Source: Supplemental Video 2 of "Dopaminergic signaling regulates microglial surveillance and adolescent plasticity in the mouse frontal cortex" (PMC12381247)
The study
The authors use two-photon imaging through a chronic cranial window in awake, head-fixed mice to ask whether microglia, the brain's immune cells, respond to dopamine (DA) signals in the frontal cortex (area M2), and how this relates to DA axons in adolescence.

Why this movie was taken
It is the stimulated recording, to compare with an unstimulated one (Video 1). Adolescent Cx3cr1-GFP x Th-Cre mice have GFP-labelled microglia; a virus injected into the ventral tegmental area puts channelrhodopsin-2-tdTomato in DA neurons. Blue light (473 nm) over the window stimulates their axons in M2: one train per minute for 10 min (10 pulses of 3 ms at 50 Hz), with imaging between trains. Single greyscale panel, apparently the GFP microglia channel; axons are not shown separately. Each frame is a 10 µm maximum-intensity projection. 11 frames, 1 min apart; printed labels run from "0min" to "10min Stim". Scale bar 20 µm.

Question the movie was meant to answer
Do microglia and their processes change in shape, extent or movement during DA axon stimulation, and if so how?

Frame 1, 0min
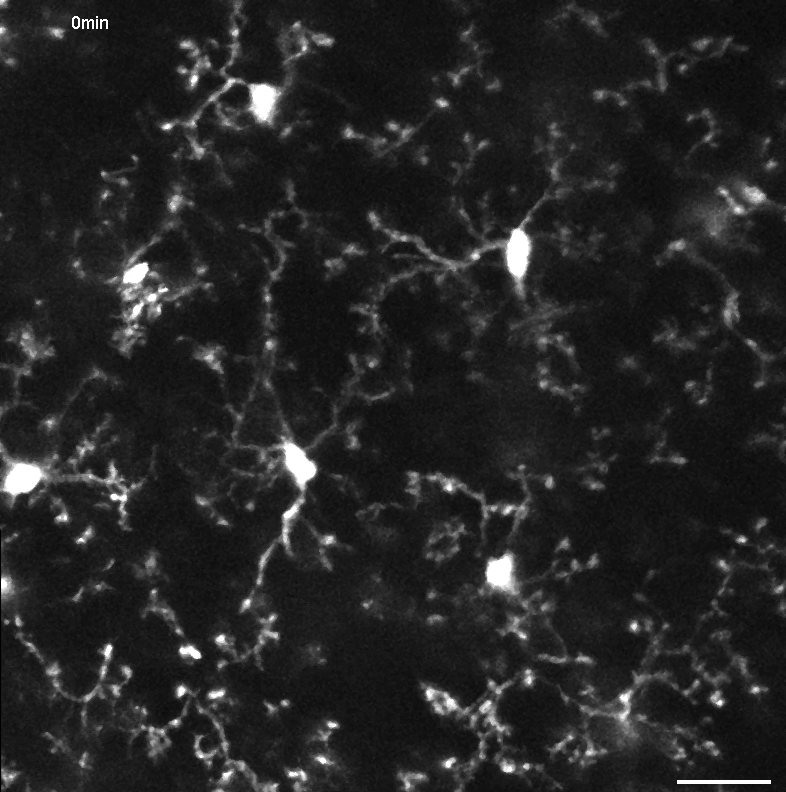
Microglia in M2 of this awake adolescent mouse sit in their ramified, surveying form. GFP fills about six compact cell bodies, each sending a few primary processes that split into thin, knobby branches within its own territory, with little overlap between neighbours. Many processes seem detached, probably because their parent cells lie above or below the 10 µm projection. No cell is rounded up or stripped of branches, and no processes converge on a common point, so nothing suggests a response to injury from the window.

In the living cortex, such cells usually keep their bodies still while actin-driven branches extend and retract over minutes, sampling synapses, axons and vessels. Transmitters can tune this: ATP and ADP attract processes through P2Y12, whereas noradrenaline in awake mice restrains surveillance through β2 receptors. Dopamine could act on microglia directly, or indirectly through neurons, astrocytes or co-released signals.

The experiment drives dopamine axons from the ventral tegmental area with brief light trains, and these axons are invisible here. Several process endings are already swollen or bulbous, so later bulbs alone would not show a response. A single frame gives shape but not motility; this arbor is the reference for extension, retraction or new contacts.

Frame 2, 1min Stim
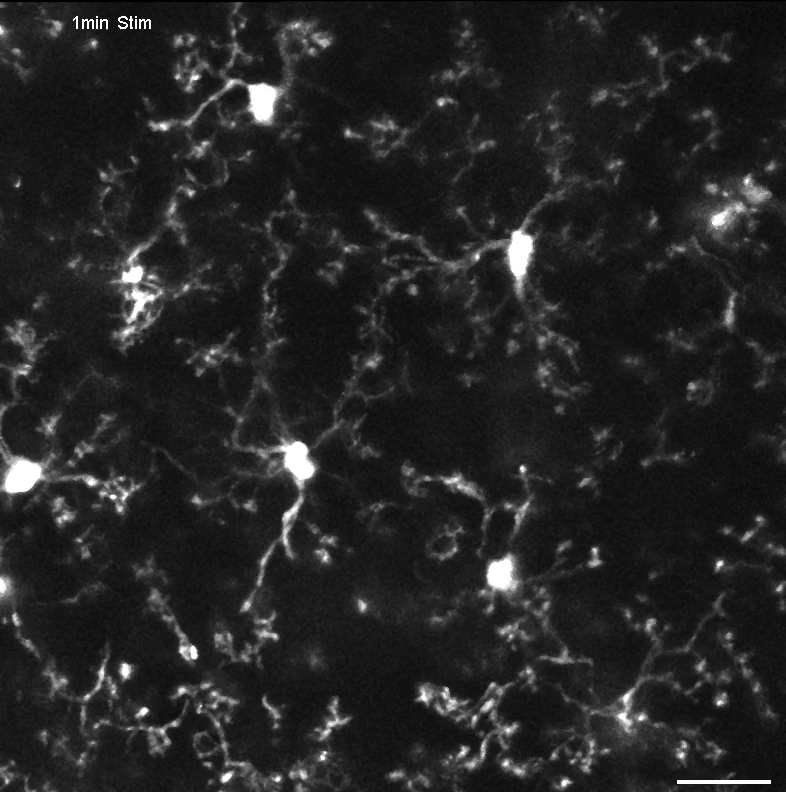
Microglia are remodelling their fine branch tips while holding their main scaffold in place, the normal pattern of surveillance. Cell bodies and most primary branches keep their positions, but the cell at the left edge has turned a forked ending into a small mesh of fine twigs. In the territory below it, one upturned process has lost its bright knob and tapers to a thin tip, while a nearby process now runs continuously into a cupped or ring-like ending. Gains and losses occur side by side, with no clear net outgrowth and no shared direction.

Local actin assembly and disassembly probably drive these changes, since they are confined to the ends. The first light train has probably just been given, but one minute of mixed turnover is also what unstimulated microglia show in other work, so this is not yet evidence of a dopamine response. Some faint strands that appear or fade, and the brighter blurred cell at the right, may reflect a slight depth shift in the awake animal.

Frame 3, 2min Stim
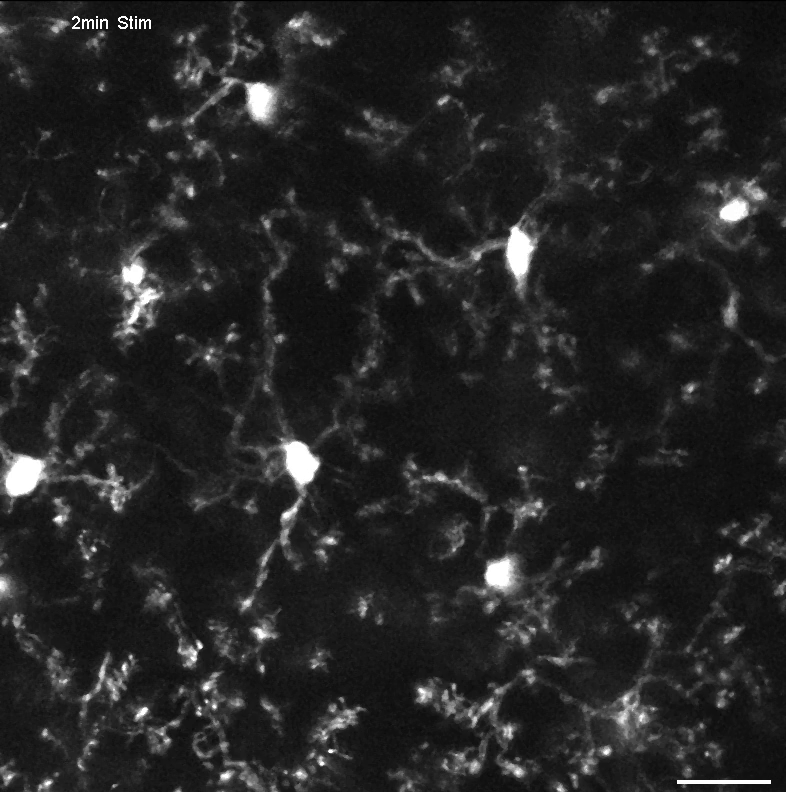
Microglia keep turning over their outermost branches, but brain movement probably accounts for much of the fine detail that has just appeared. Several endings look like tufts of twigs at once: short fingers beside the upturned process below the left-edge cell, a split bulb on the neighbouring process, and a brush near the bottom centre. These branches are unrelated, yet across the lower part of the field thin strands are paired about 2 µm apart in the same direction, as expected if tissue shifts between the projected planes. Actin-driven filopodia could still contribute, but cannot be separated here.

The scaffold holds. The upturned process is still about 11 µm long, and cell bodies and thick branches keep their positions. The open ring of process beside the lower-central cell is less open than before, perhaps a curled tip starting to collapse. The blurred cell at the upper right now shows a sharp body, supporting the earlier suspicion of a depth shift. There is no shared target, and nothing yet to attribute to dopamine.

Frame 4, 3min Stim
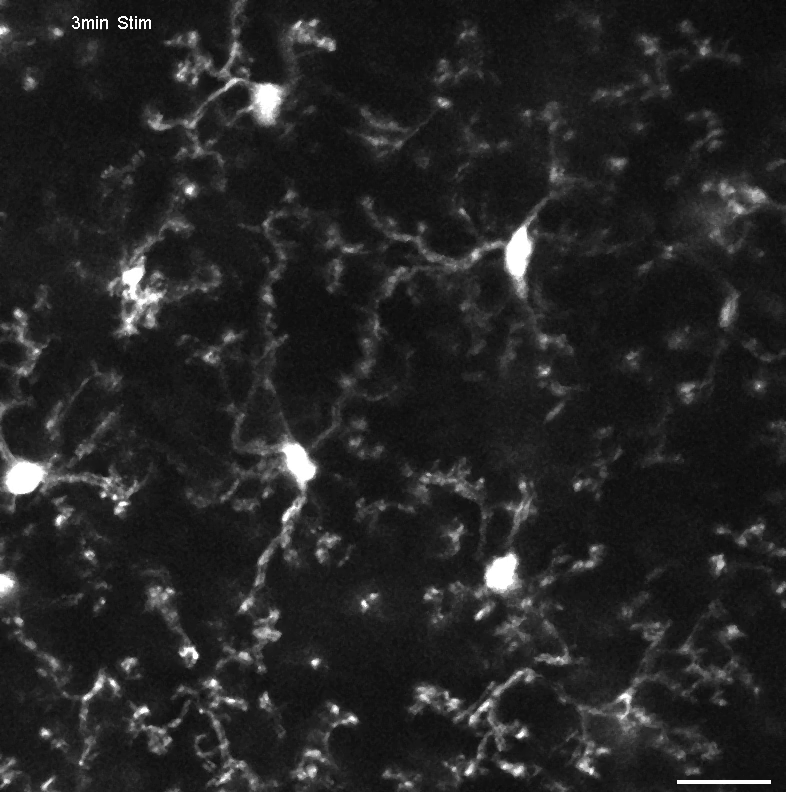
Microglia now show a clear retraction: below the left-edge cell, the upturned process has shortened from about 11 to 7 µm and ends in a short fork, while its base stays bright and in place. Withdrawal is therefore likelier than loss of focus, probably with actin disassembling as the tip is pulled back. On the lower-right cell, a thin arm that reached about 14 µm from its branch point at 1 min now stops near 11 µm, and the ring beside the lower-central cell has collapsed to a short curl.

Other apparent losses are weaker evidence. Last minute's fingers and brush have become single endings, but the paired strands have gone too, so this is mostly recovered sharpness. The neighbouring process with split knobs now ends in a small bright cup, much like its hollow ending at 1 min; it may curl around something unlabelled, such as a bouton, but engulfment cannot be shown. The compact upper-left cell shows a clearer side branch, so loss is not uniform. The sharp body at the upper right has dropped out of the projection, so depth still shifts.

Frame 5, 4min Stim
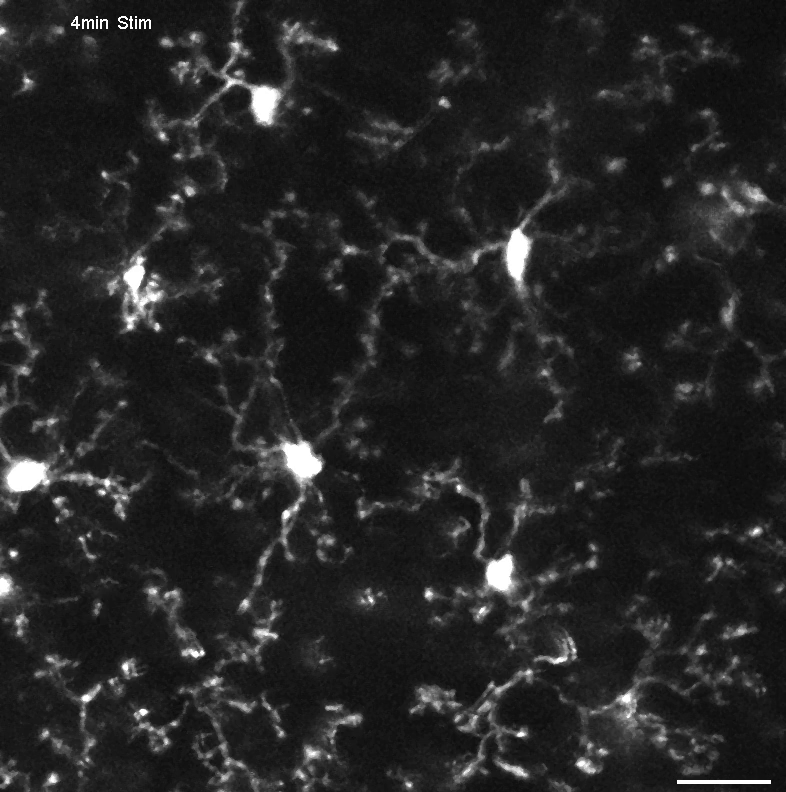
Microglia continue to withdraw two arms in separate territories while rearranging other tips. The upturned process below the left-edge cell is now a stump of about 4 µm, and the small twig clusters near it are no longer joined to it. The lower-right cell's thin arm has shortened again, to about 9 µm. Each has now lost some 2-4 µm per minute in a consistent direction, which a flicker of focus would not readily produce. A retraction signal could act this way, but ordinary surveillance also includes withdrawals.

Elsewhere, the small cup has opened into a broad, blunt front, which fits a curled tip that spread again better than lasting engulfment. Under the lower-central cell, an ending looks like a fan of parallel filaments, but nearby branches repeat at the same spacing, so brain movement has probably multiplied one filament.

Cell bodies and main branches stay put, and nothing resembles the convergence seen toward ATP in other work. The lower-central cell's upper branch now joins its body clearly; slight refocusing could explain that.

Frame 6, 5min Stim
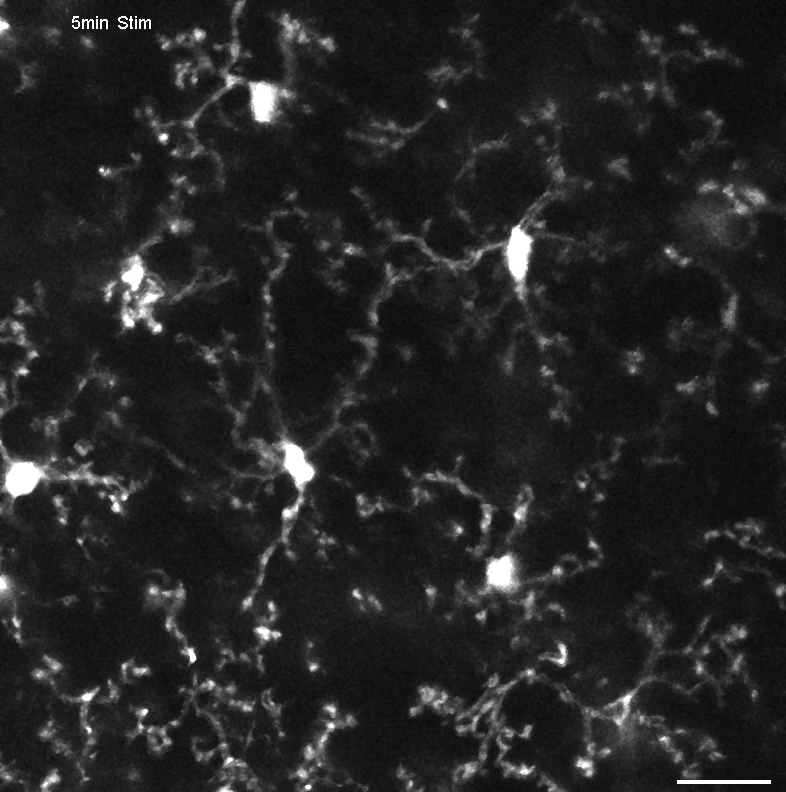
Microglia keep shortening the same two arms while tips elsewhere turn over in both directions. The upturned process below the left-edge cell is down to about 3 µm and the lower-right cell's thin arm to about 8 µm, so neither has regrown. The broad, blunt front has narrowed to one bright knob on a thinner process, as if the tip had drawn in its spread edge, and the ring beside the lower-central cell is now only a knob.

The compact cell at the upper left has built a denser tangle of small loops below its body, and a ring-like ending has appeared beside the central cell's right-hand ascending branch; rings may be tips curling around unlabelled structures. The apparent fan beneath the lower-central cell is again a short hook.

The thick branches persist, but the central cell body looks narrower and the lower-central cell's upper branch again seems detached, so slight refocusing is likelier than soma remodelling or branch loss. Halfway through stimulation, steady withdrawal of two arms hints at more than random flicker, but gains elsewhere balance it, and a dopamine effect cannot be separated from baseline surveillance.

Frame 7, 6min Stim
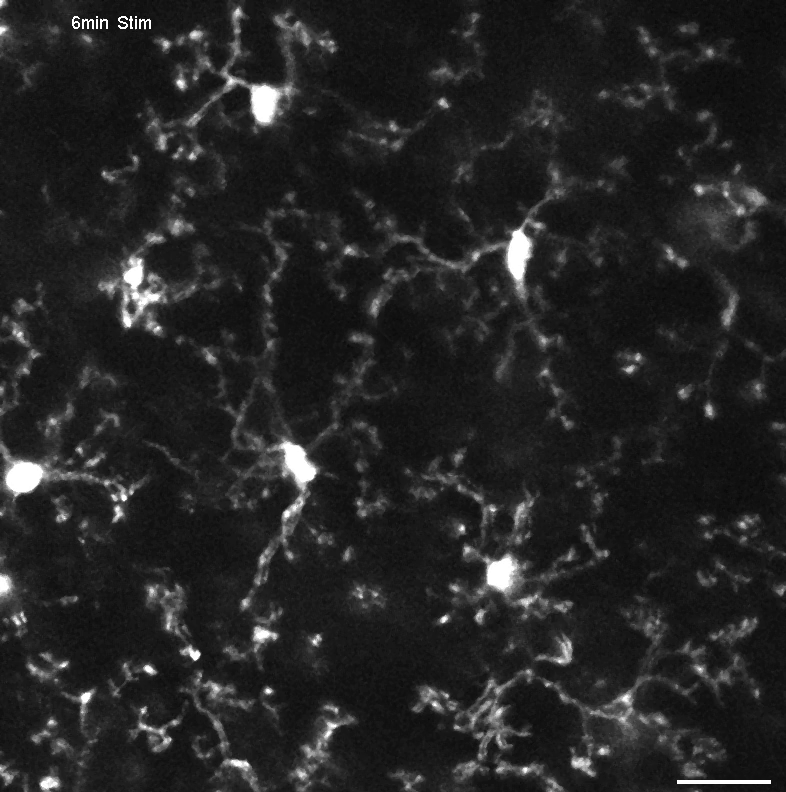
Microglia have opened a gap between two neighbours: the chain formed by the upper-central cell's descending branch and the central cell's right-hand ascending branch, nearly continuous over the past few minutes, is now broken by a few micrometres. The facing ends are bright and blunt, so local withdrawal is plausible, although one linking segment leaving the projection would look the same. The lower-right cell's thin arm has almost disappeared, leaving only a nub at its branch point, and the upturned process below the left-edge cell is a stump under 3 µm ending in a bright knob.

Other tips rearrange without net loss. The ring-like ending beside the central cell's ascending branch has opened into a knobby strand, so that curl was probably brief probing. The left-edge cell's rightward process ends in a clearer fork, and below it the upper end of the neighbouring process has widened from two knobs into a loose mesh. The compact upper-left cell has thinned its tangle.

The fan beneath the lower-central cell has returned and some branches look striped, so movement between planes may again multiply strands. Cell bodies stay put and no processes converge.

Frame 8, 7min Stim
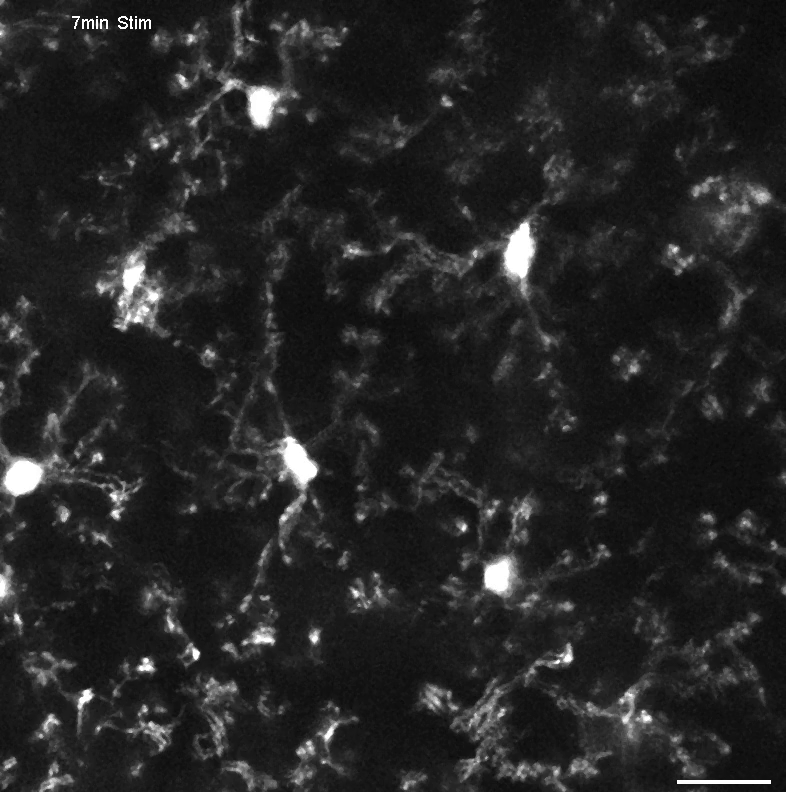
Microglia keep their cell bodies and most of their main scaffold, but brain movement now limits how much tip remodelling can be read. Thin branches look doubled or frayed in several unrelated cells at once, including the left-edge cell's rightward process and the upper-central cell's leftward branch. Independent cells would be unlikely to split their branches in step, so displacement between the projected planes is the likelier cause. It may also explain the central cell's descending process, which seems broken below its clearer side branch, and the denser tangle under the compact upper-left cell.

The best candidate for real remodelling is the isolated knob cluster between the central and lower-central cells, which has become brighter with short fingers, perhaps a tip sprouting filopodia or one moving into the projection. The fan beneath the lower-central cell is again a compact knob. No processes converge and no cell withdraws its arbor; this minute adds little evidence for or against a dopamine effect.

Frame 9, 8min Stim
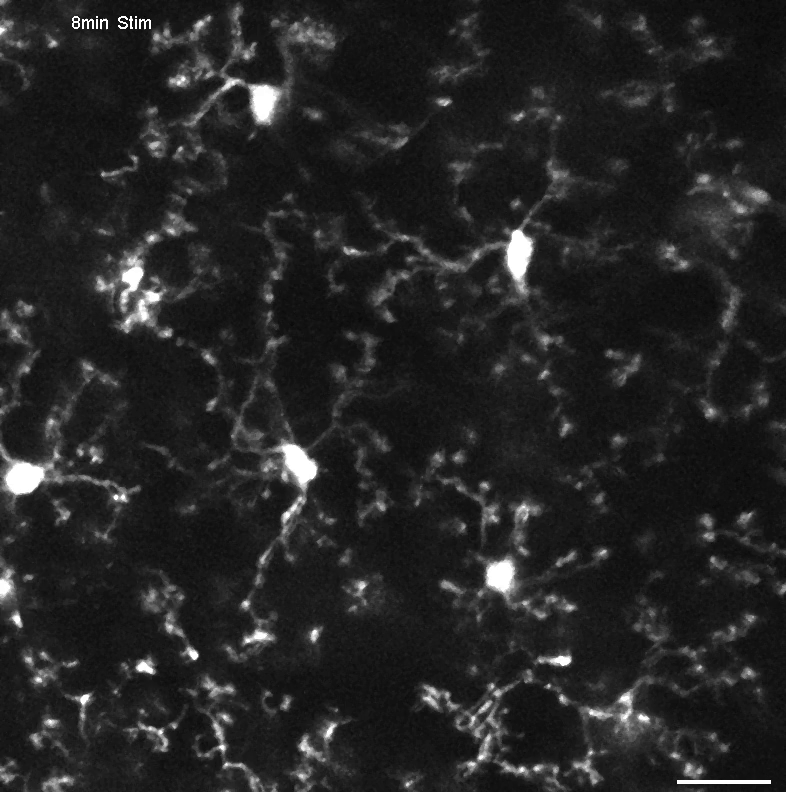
Microglia have kept their main arbors intact, and the return of sharp single branches confirms that last minute's widespread fraying was mostly brain movement. The left-edge cell's rightward process and the upper-central cell's leftward branch are again single, and the central cell's descending process runs unbroken to its knobby terminal cluster. The gap between the upper-central and central cells' facing branches persists in this sharper view, so it is not a product of blur. The two arms that shortened earlier, the upturned process and the lower-right cell's thin arm, have not regrown.

Tip turnover continues. The left-edge cell's fork now sends a thin twig about 7 µm long down to a small star-shaped tuft, the best candidate for extension this minute. The knob cluster between the central and lower-central cells has dimmed and lost most of its fingers, fitting a short-lived probe or a tip leaving the projection. The bright hooked ending below the lower-central cell is now a straight club, perhaps reshaped by actin.

The upper-central cell's ascending branch shows a clearer fork, which recovered focus could explain. Extension and loss coexist without shared direction, so a dopamine effect remains unproven.

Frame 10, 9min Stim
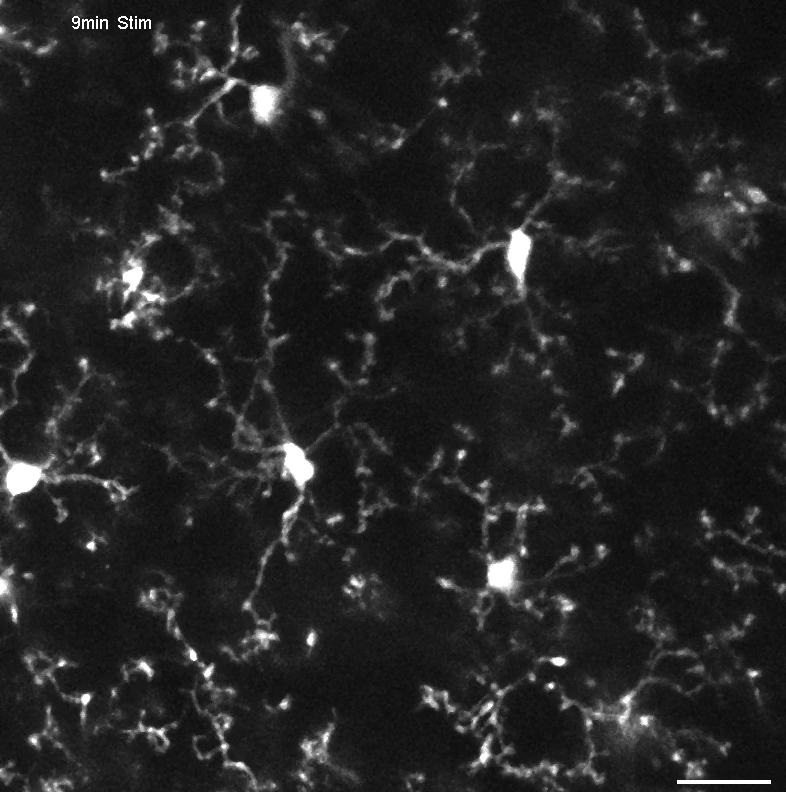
Microglia are still reshaping their tips on an unchanged scaffold, and the sharper view makes losses more credible than gains. The left-edge cell's rightward process has lost the twig that hung from its end, while the remaining fork has closed into a small loop. This probably reflects one filopodium retracting as its neighbours rearrange through local actin turnover. Beneath the lower-central cell, the thick club has shrunk to a bright knob on a thin process, another compact ending that lasted about a minute.

Apparent gains are less secure. Below and between the left-edge and central cells, a process that ended in a knob now nearly meets a strand beneath it, and the lower-central cell's two ascending branches look bridged. Either could be tip extension, but thin branches have also sharpened in unrelated cells, so clearer focus may simply reveal them. Near the end of stimulation, turnover remains local and undirected, leaving a dopamine effect unresolved.

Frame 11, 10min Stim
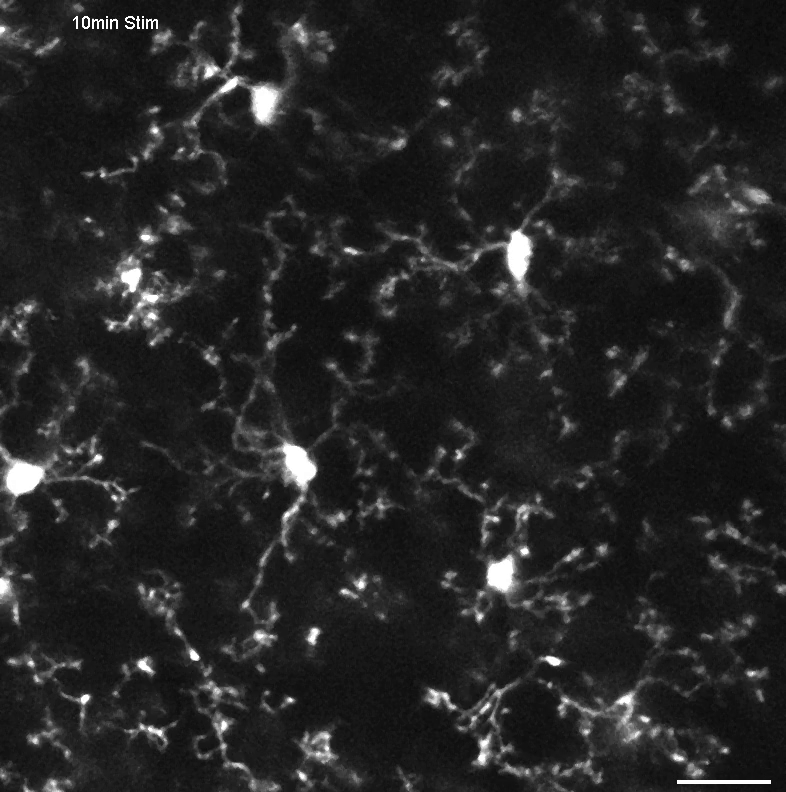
Microglia end the ten minutes of stimulation still reshaping their tips from cell bodies that have stayed in place. The clearest gain is in the top-left cell's territory, where a thin tip reaches about 3.5 µm beyond the far end of a hooked strand. That strand was present from the start, and the cell's lower-left process now runs into it. The left-edge cell's looped side branch has opened into separate arms, one ending in a bright knob, and the isolated knob below it has become a small branched cluster. Actin-driven protrusion probably underlies these changes, although a process entering the projection could mimic the cluster.

The apparent bridge between the lower-central cell's ascending branches has gone, so any contact there was brief. The upper-central cell's leftward branch looks broken, but nearby structures are also blurred, making motion or defocus likelier than retraction.

Not all the turnover has been reversible: the upturned process has gone from about 13 µm to a knob, and the lower-right cell's thin arm is lost. Neither has regrown, yet no cell has withdrawn its whole arbor. Whether dopamine-axon stimulation changed the balance of extension and retraction requires quantitative comparison with unstimulated cells.

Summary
Microglia survey M2 by keeping their cell bodies and main branches in place while fine tips extend, curl and retract, probably through local actin turnover. At 0 min they were ramified in largely separate territories. Two arms then withdrew steadily and did not regrow: below the left-edge cell, an upturned process shortened from about 13 µm at 0 min to 7 µm at 3 min, 3 µm at 5 min and a knob by 8-10 min, and the lower-right cell's thin arm shrank from about 14 µm at 1 min to a nub at 6 min. From 6 min a gap also parted the facing branches of the upper-central and central cells. Gains occurred too, including a tip about 3.5 µm longer in the top-left cell's territory at 10 min. The tufts at 2 min and fraying at 7 min came largely from brain movement. Total arbor area was about 13% of the field at both 0 and 10 min, so local retraction was offset elsewhere. No cell rounded up or migrated, and no processes converged. How dopamine might act on these cells cannot be seen here.

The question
The movie answers partly. Tips changed shape and position throughout, with about a third of the arbor area gained and a third lost each minute, part of it from motion. Two sustained local retractions are credible, but whole-field withdrawal or expansion is not visible. The movie does not show whether stimulation caused these changes: it has one prestimulation frame, no visible axons, and depth shifts. The authors' captions describe reduced surveillance across mice and retraction inhibited by SCH (probably a D1-receptor blocker); the retractions fit that, but two arms cannot establish it. Video 1 is a poor minute-by-minute control, because its 9 min frame nearly repeats 0 min and its 10 min frame repeats 5 min. Its neighbouring frames overlap less than those here (25-49% against 43-58%), but the SCH movie overlaps as much or more (53-58%), so steadiness of the tissue confuses the comparison. Stable baseline recordings of the same cells are needed.

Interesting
1. The upper-central and central cells' branches form a nearly continuous chain at 1-5 min, but a gap of a few micrometres separates them from 6 to 10 min. Neighbours may touch at a territorial border and then withdraw. I am fairly sure of the gap, less sure of contact. Volumetric imaging with differently labelled neighbours would test this.

2. Cups and rings had very different lifetimes. A ring beside the lower-central cell at 0-1 min collapsed to a knob by 5 min, a hollow ending near the left-edge cell lasted from 1 to 3 min, and a loop near the bottom edge persisted throughout. Some might be inspections of boutons or spines, but chance curling is equally possible. My confidence in the shapes is moderate, in their purpose low. Labelling dopamine boutons and other synapses, then comparing contact rates with randomly shifted positions, would help.

3. The compact upper-left cell keeps a dense tangle beside its small body from 0 to 10 min, unlike its neighbours. It could be wrapping a vessel or neuron, be in another state, or be cut by the projection. The difference is clear, its cause uncertain. Deeper stacks with vessel and neuronal labels, followed by marker staining, could distinguish these.

